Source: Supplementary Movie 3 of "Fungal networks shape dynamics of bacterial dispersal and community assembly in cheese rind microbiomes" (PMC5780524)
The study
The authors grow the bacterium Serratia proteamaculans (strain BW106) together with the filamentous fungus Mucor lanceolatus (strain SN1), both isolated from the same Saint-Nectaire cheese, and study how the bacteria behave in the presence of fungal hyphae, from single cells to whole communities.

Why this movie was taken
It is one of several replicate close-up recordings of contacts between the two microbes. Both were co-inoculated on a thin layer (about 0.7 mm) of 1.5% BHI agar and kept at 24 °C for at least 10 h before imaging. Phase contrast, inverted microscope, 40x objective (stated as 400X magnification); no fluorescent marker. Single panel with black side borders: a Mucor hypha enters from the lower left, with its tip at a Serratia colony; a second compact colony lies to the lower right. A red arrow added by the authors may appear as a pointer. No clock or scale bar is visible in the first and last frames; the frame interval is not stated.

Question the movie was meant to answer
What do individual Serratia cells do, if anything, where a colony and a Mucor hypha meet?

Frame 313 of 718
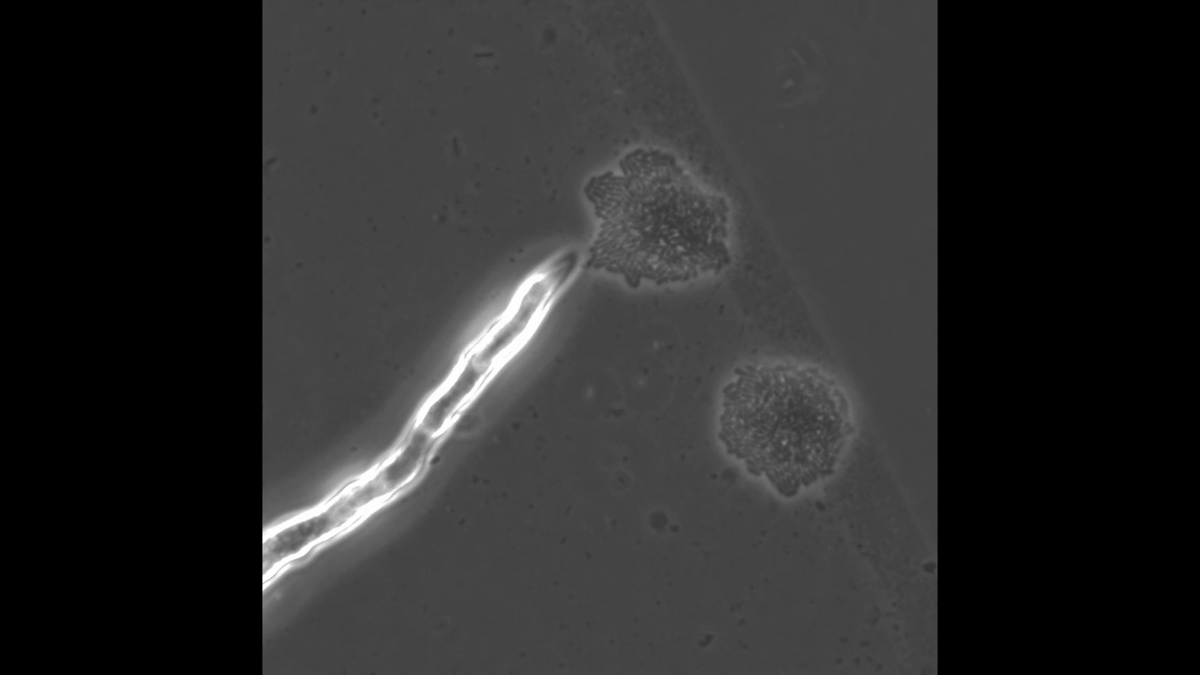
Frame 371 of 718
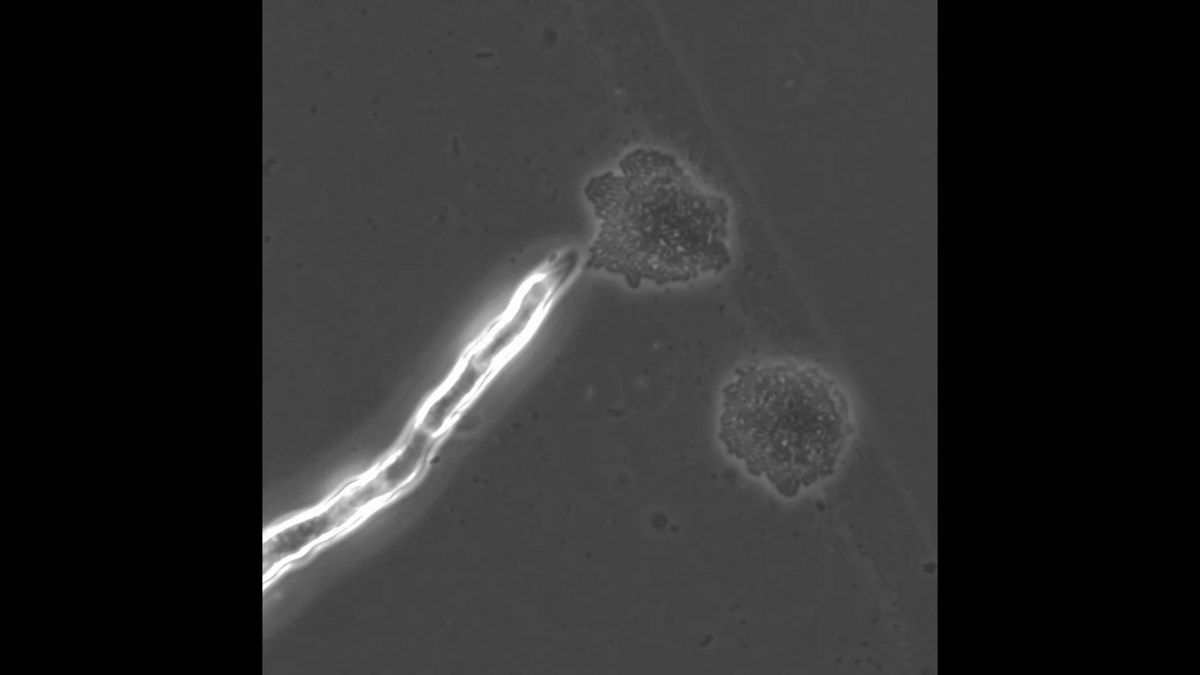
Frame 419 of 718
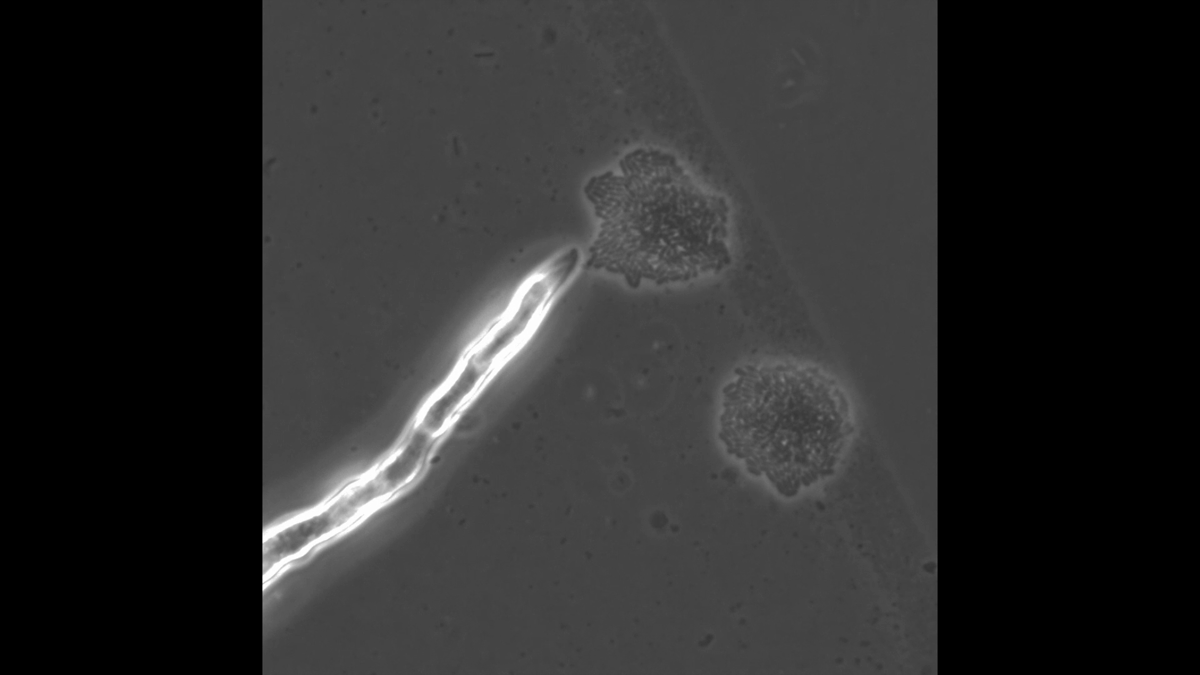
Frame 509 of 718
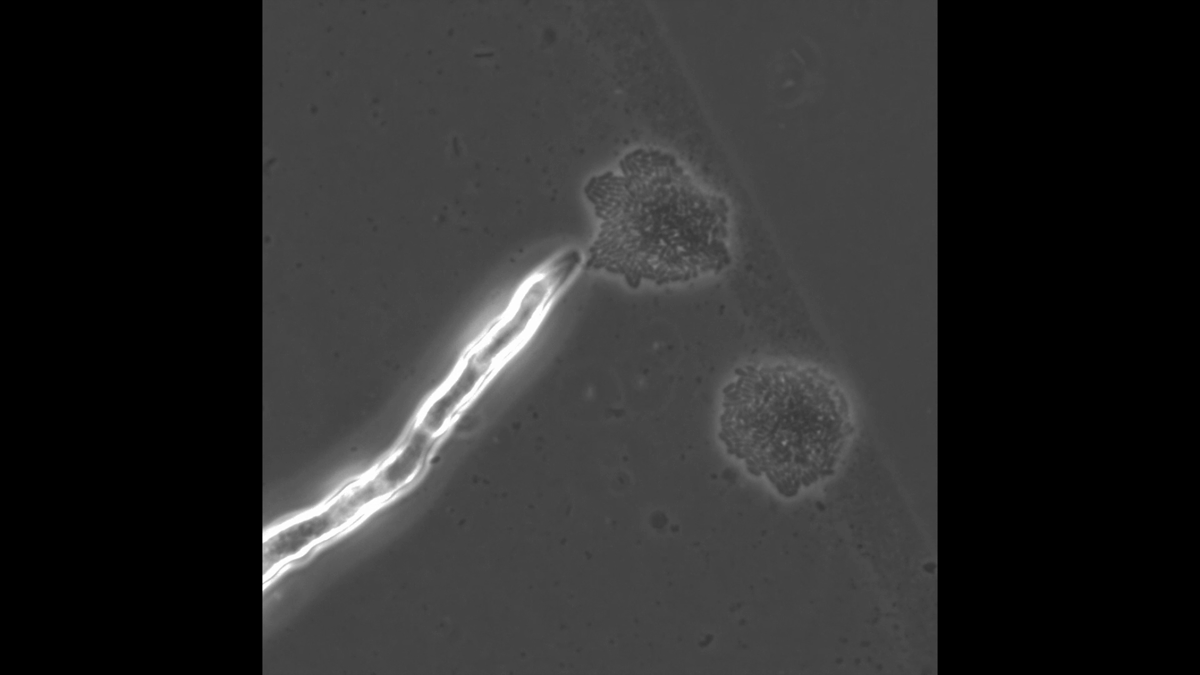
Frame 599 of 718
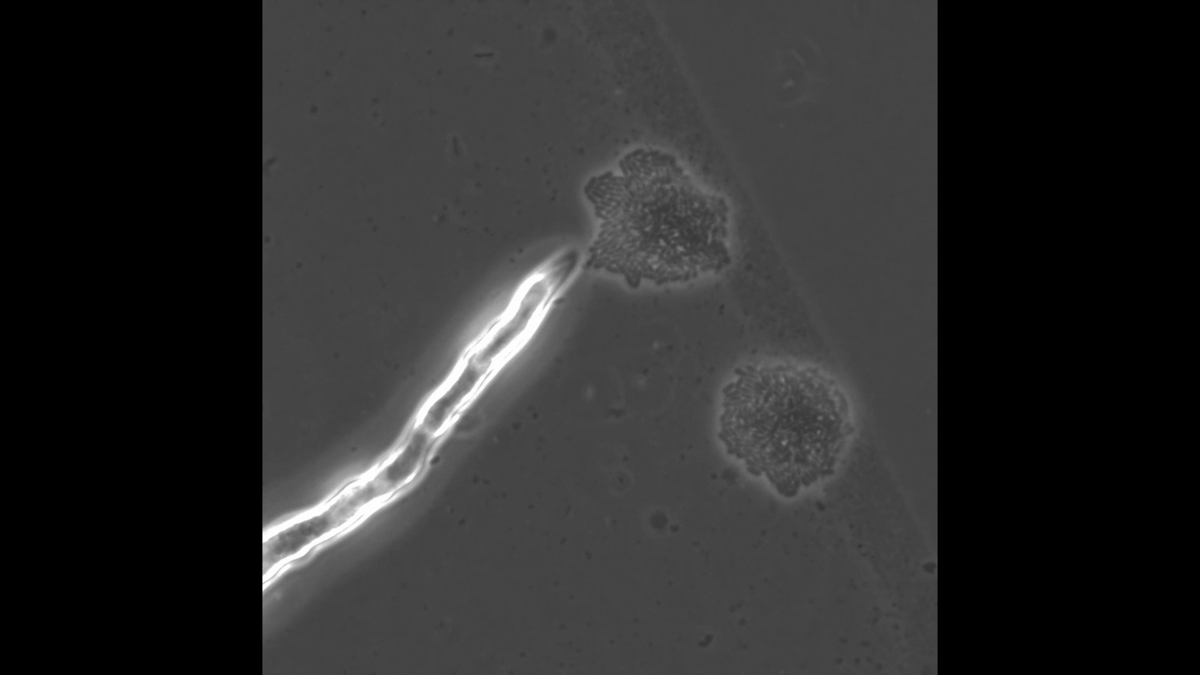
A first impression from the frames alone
A motile cell stays at the hyphal apex for about 150 frames, swinging but not leaving. Seen: after crossing the shaft at about one cell length per five frames, the rod stays on the apex from about 377 to 529. It keeps changing orientation, so the tip looks broad, blunt or narrow by turns (389, 410, 419, 451, 509, 512). The stay is far longer than its flank pause near 301-317, and it comes back to the apex at about 635-655. Inference: the strongly curved end of the film may trap a swimmer geometrically, nutrients or exudates at the tip may attract it, or it may be briefly tethered by one pole. Chemotaxis would make the tip a biological target, while a meniscus trap would make it a physical one. It is one cell, so the preference is unproven.

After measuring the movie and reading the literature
A bacterium shuttles around a fungal hyphal tip
One swimming Serratia cell stayed at the tip of one Mucor hypha for about 150 movie frames, sliding back and forth around its rounded end before swimming off; why it stayed is untested, and one cell in a sister movie shuttled even longer on the side of a hypha.

This is one cell on one hypha. In Movie 3 a swimming Serratia rod arrives along the upper flank of a Mucor hypha, occupies its apex from about frame 379 to 529, then leaves along the lower flank. It was detected in 69 of 74 sampled frames, well outside the signal of the empty tip, without drift, repeated frames or measurable growth to mimic it. The interval hardly depends on how large the apex zone is drawn. The cell passed this apex five times; only one passage was long.

The decisive tests cannot be run here: dwell times of many cells, non-chemotactic or non-adhesive strains, single cells on glass fibres. What makes the cell stay is therefore inference.

What can be seen is how it stays. Net speed falls to roughly a quarter to a third of its flank speed and recovers on leaving. In 38 well-segmented frames the rod lies tangent to the rounded cap and turns as it moves around it, more closely than in any of 5,000 shuffles, though successive frames are not independent. Neither end stays fixed, and near frame 515 the cell slides about one cell length along the shoulder and returns. That speaks against a lasting one-pole tether.

Is the tip special? The evidence is divided. Within Movie 3 it looks so: the longest dwell I could find on the upper flank was at most 38 to 44 frames, against 150 at the apex. In Movie 2, however, another cell shuttles on a flank for more than 220 frames, still going at the end, and the colony-facing apex is unvisited. That flank cell moves over little more than its own length, so a tether there is not firmly excluded. A further cell pauses about 60 frames on a tip shoulder. In crowded Movie 1, motion at 11 tips is mixed and stays below the densest webs, but this does not measure dwell.

I favour a free swimmer held by local film shape, at even odds; the other, short apex passages and the contrast with the flank in Movie 3 count against it. Attraction and chance remain open.

The source paper shows pioneers swimming in the liquid layer but, in the passages and figures I read, no tip dwell. The behaviour is already in print for Bacillus on Aspergillus: cells reach tips, remain for some time and reverse. Pseudomonas gathers at film edges on Pythium. What is left as new is a second species pair and one cell's measured sliding: a new case of a known kind.

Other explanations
1. Attraction to tip exudates or to the adjacent colony (0.25). For: 5 passages and 214 of 718 frames at one apex; no flank dwell of similar length in this movie. Against: a longer stay on a Movie 2 flank, unvisited colony-facing apex there, Movie 1 tips not above webs. Not excluded; no chemotaxis test exists here.
2. Chance run of reversals or a behavioural slow spell (0.15). One long stay of five passages cannot exclude it.
3. Tether by one end (0.08). Against: no fixed end and a one-cell-length excursion. Brief attachments remain possible. For the Movie 2 flank cell a tether is less clearly excluded: range 19 by 8.5 px against a segmented length of 16.5 px; ends scatter 6.1 and 6.2 px, centroid 5.4 px.
4. Artefact or cytoplasm (0.02). Against: empty tip stable before and after, rod seen arriving and leaving.

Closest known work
Nearest: PMC7574024 (opened at passages), Bacillus subtilis on Aspergillus nidulans: 'Some bacterial cells reached the hyphal tips and then reversed their direction after remaining at the tip for some time (Fig 1F and Video 3)'. Same: swimmers linger at a tip, then reverse. Left as new: another bacterium and fungus, and the measured tangential sliding in one cell. I did not view its figure or video.
PMC13637486 (opened at passages): Pseudomonas putida on Pythium ultimum accumulates at liquid-film edges and is trapped in liquid pools in 8 of 26 observations. Same: film limits hold swimmers. Differs: populations, microfluidic device.
Not opened, abstracts only: PMC7214458 and PMC8092623 (bacteria in confinement), PMC4876399 (sperm in corners), PMC7567819 (pH chemotaxis of Rahnella to Fusarium hyphae).

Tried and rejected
Duplicate frames, drift and tip growth as causes. Fixed-end tether for the apex cell. General tip preference: not supported by Movies 1 and 2, though the same-cell flank comparison in Movie 3 does favour the apex. The first tracker lost the cell at frames 115-325 because its crop ended; a flank kymograph recovered it with gaps, 80 of 149 samples detected. Absolute times not used: the frame interval is unstated, and only playback of about 30 frames per second is suggested by Movie 2. Not possible here: dwell times of many cells, non-chemotactic or adhesin mutants, and single cells on glass fibres.

